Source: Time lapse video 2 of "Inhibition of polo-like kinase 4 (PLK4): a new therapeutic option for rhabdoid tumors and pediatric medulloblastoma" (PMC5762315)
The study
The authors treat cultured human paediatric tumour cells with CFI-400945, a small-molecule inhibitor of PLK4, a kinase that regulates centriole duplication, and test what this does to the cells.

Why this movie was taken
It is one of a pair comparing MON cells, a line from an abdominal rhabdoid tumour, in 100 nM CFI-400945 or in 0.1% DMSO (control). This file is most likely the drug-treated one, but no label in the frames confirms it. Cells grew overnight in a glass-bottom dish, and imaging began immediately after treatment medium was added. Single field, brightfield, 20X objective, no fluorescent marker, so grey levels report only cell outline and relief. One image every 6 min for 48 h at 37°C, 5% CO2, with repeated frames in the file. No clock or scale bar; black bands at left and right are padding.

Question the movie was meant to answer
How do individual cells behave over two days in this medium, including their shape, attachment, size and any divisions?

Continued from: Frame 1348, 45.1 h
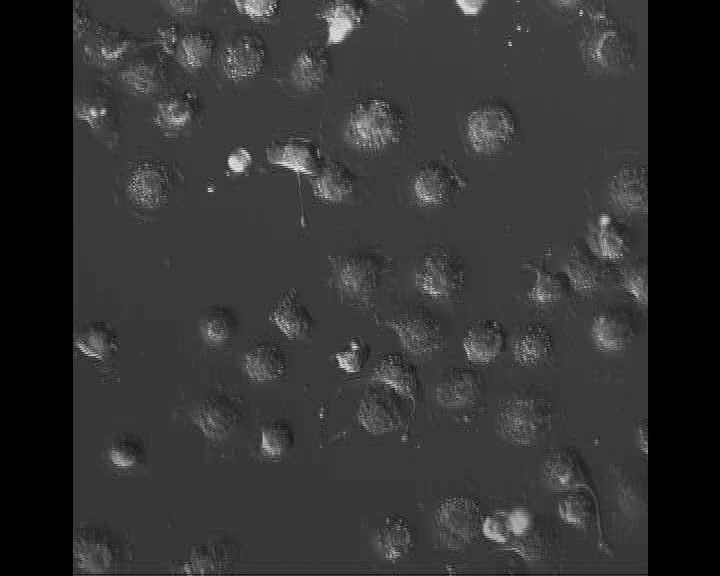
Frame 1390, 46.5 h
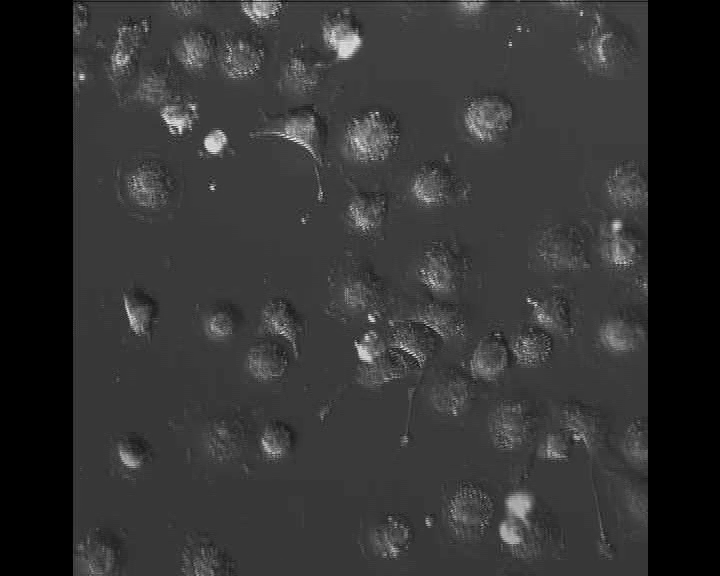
The cells are mainly crawling and remodelling their tails, with no division, new mitotic-looking sphere or clear death. The upper-left migrant loses its swollen-tipped tail by 45.6 h and leaves the tip behind as a fragment. It then parts from the neighbour below and draws out a second tail where they touched, as its rear bows into a concave arc. This tail's tip shifts toward the departing neighbour, so a thin tether may be pulling it. The concave edge is probably contractile actomyosin held between adhesions.

Other tails act as true anchors: in the lower centre and at lower right, cell bodies advance while their swollen tips stay put, stretching the processes taut. The compact central cell parts from its small bright companion by about 46.0 h, and the companion stays near a broad cell, which favours debris or a fragment over a daughter.

At lower right, two bright round bodies turn around each other over a thin cell that extends, then withdraws, a long process. This supports weak attachment over mitotic arrest.

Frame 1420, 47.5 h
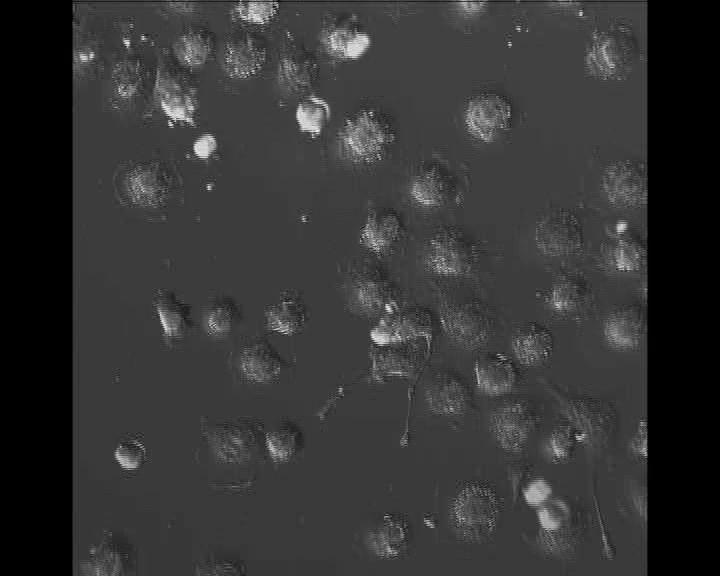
The cells remain contractile and motile as the movie nears its end, with no division visible. The upper-left migrant first draws in its lower tail while its left one holds, and stays stretched between contacts until 47.0 h. By 47.2 h the left attachment has failed, and the cell snaps into a bright, compact body beneath the neighbour above. This recoil within about 12 min, straight from a taut shape, suggests stored actomyosin tension released by failing adhesions rather than mitotic rounding, although chromosomes are unseen. Nearby, beside the small persistent sphere, another cell has contracted into a bright body with many blebs and stays so, which could be early death or strong cortical contraction.

In the lower centre, two overlapping cells keep their tail tips anchored. Their concave rear edges straighten as tension is redistributed, and the bright compact cell rides against them. At lower right, the paired round bodies shift together about a diameter alongside the thin cell, further evidence of weak attachment; they may be carried by it.

The small lower-left cell has become a sharper sphere, too late to learn its outcome. Persistent movement without traceable daughters is compatible with failed division, but cannot establish polyploidy or its cause.

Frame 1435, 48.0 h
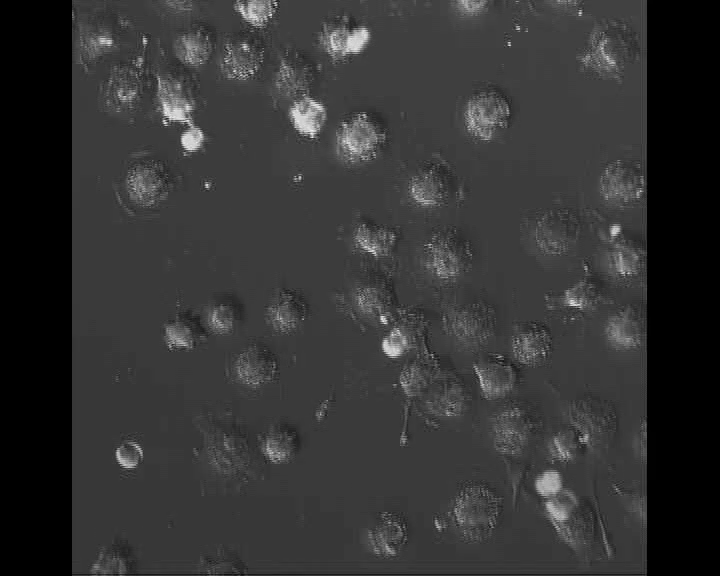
The cells end the movie attached, motile and contractile, with no division visible. In the lower centre, one of the overlapping cells loses its left-hand tail: the process thins by 47.8 h and is disconnected by 47.9 h, leaving a remnant on the dish. The taut, concave rear edge then disappears and the cell becomes compact against its right-hand neighbour, while the other swollen tip still holds. Adhesion failure probably released tension that both anchors had carried. At the left, another cell draws in its upper tail and becomes compact beside its neighbour, again more like recoil than mitosis.

At lower right, the thin cell lengthens with the two round bodies still alongside it, supporting passive carriage. The blebbing cell at upper left stays bright and contracted, while the lower-left sphere stays smooth, so arrest and poor attachment remain unresolved there.

Over 48 h, rounded cells that could be followed returned to one body with no completed division traced, which suggests failed cytokinesis, and a few blebbed and condensed instead. Unseen nuclei and the missing treatment label prevent attributing this to PLK4 or Aurora B from this movie alone.

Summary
These rhabdoid tumour cells grip the dish, crawl by protrusion and contraction, and repeatedly round up, probably to enter mitosis, but then respread undivided. In the first hour most round cells flatten, and three form a furrow (0.3 and 0.9 h); one furrow clearly regresses by 1.1 h. After that, about forty rounded cells followed image by image each flatten as one cell, with no furrow. Early episodes last about 0.7–1.0 h; several after 30 h last 1.5–2 h. Rounded cells peak at about eight near 10 h, then fall, so no lasting arrest builds up. By 32.3 h many cells are broad and granular. Late on, some rounded cells fail to respread: one blebs at 34.4–35.7 h and condenses, and another does so at 39.5–41.0 h, probably dying. Two long-separate cells appear to fuse near 44 h. Migration persists throughout, with anchored tails stretching and recoiling. The likeliest cause is mitosis without cytokinesis.

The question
Largely answered for shape, attachment and division. Cells stay mostly attached and motile, and no completed division was traced; the field holds roughly 60 cells at 0.0 h and 50 at 48.0 h. In the paper's companion movie, 25 of 27 rounded cells followed pinch visibly into two, usually after about half an hour to an hour, and the population more than doubles. Furrowing is thus visible at this frame interval, and the contrast strongly suggests that this is the treated movie. Enlargement is supported: rounded cells after 22 h are slightly wider than early ones and about a quarter wider than late rounded cells in the companion, roughly twice the volume. Polyploidy cannot be seen, and the target is not settled. CFI-400945 inhibits PLK4 at 2.8 nM and Aurora B at 98 nM [PMC7519924], so 100 nM could affect both; it has caused cytokinesis failure and binucleate cells in lymphoma lines, where PLK4 was favoured as the target [PMC8222327].

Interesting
First, division fails within about an hour of imaging, before centrioles should run out. Fast loss of Aurora B activity, or a direct role of PLK4 in cytokinesis, would fit better than centriole loss. I have moderate confidence; labelled centrioles and histones, with centrinone and an Aurora B inhibitor compared, would separate these.

Second, later roundings last longer and some end in blebbing. If cells have gained chromosomes, the spindle checkpoint could take longer to satisfy, and a failed exit could trigger death. I have low to moderate confidence, because few late cells were followed. Labelled histones and a caspase reporter, with and without checkpoint inhibition, would test it.

Third, the merging cells near 44 h show that failed division may not be the only way these cells grow. Fusion is likely but engulfment is possible; two membrane colours would tell. Migrating cells also leave swollen tips and beaded remnants (43.7 and 48.0 h), perhaps like migrasomes, which form by local swelling of retraction fibres [PMC9950420]. Long tails occur in the companion movie too, so the drug is probably not needed for them.

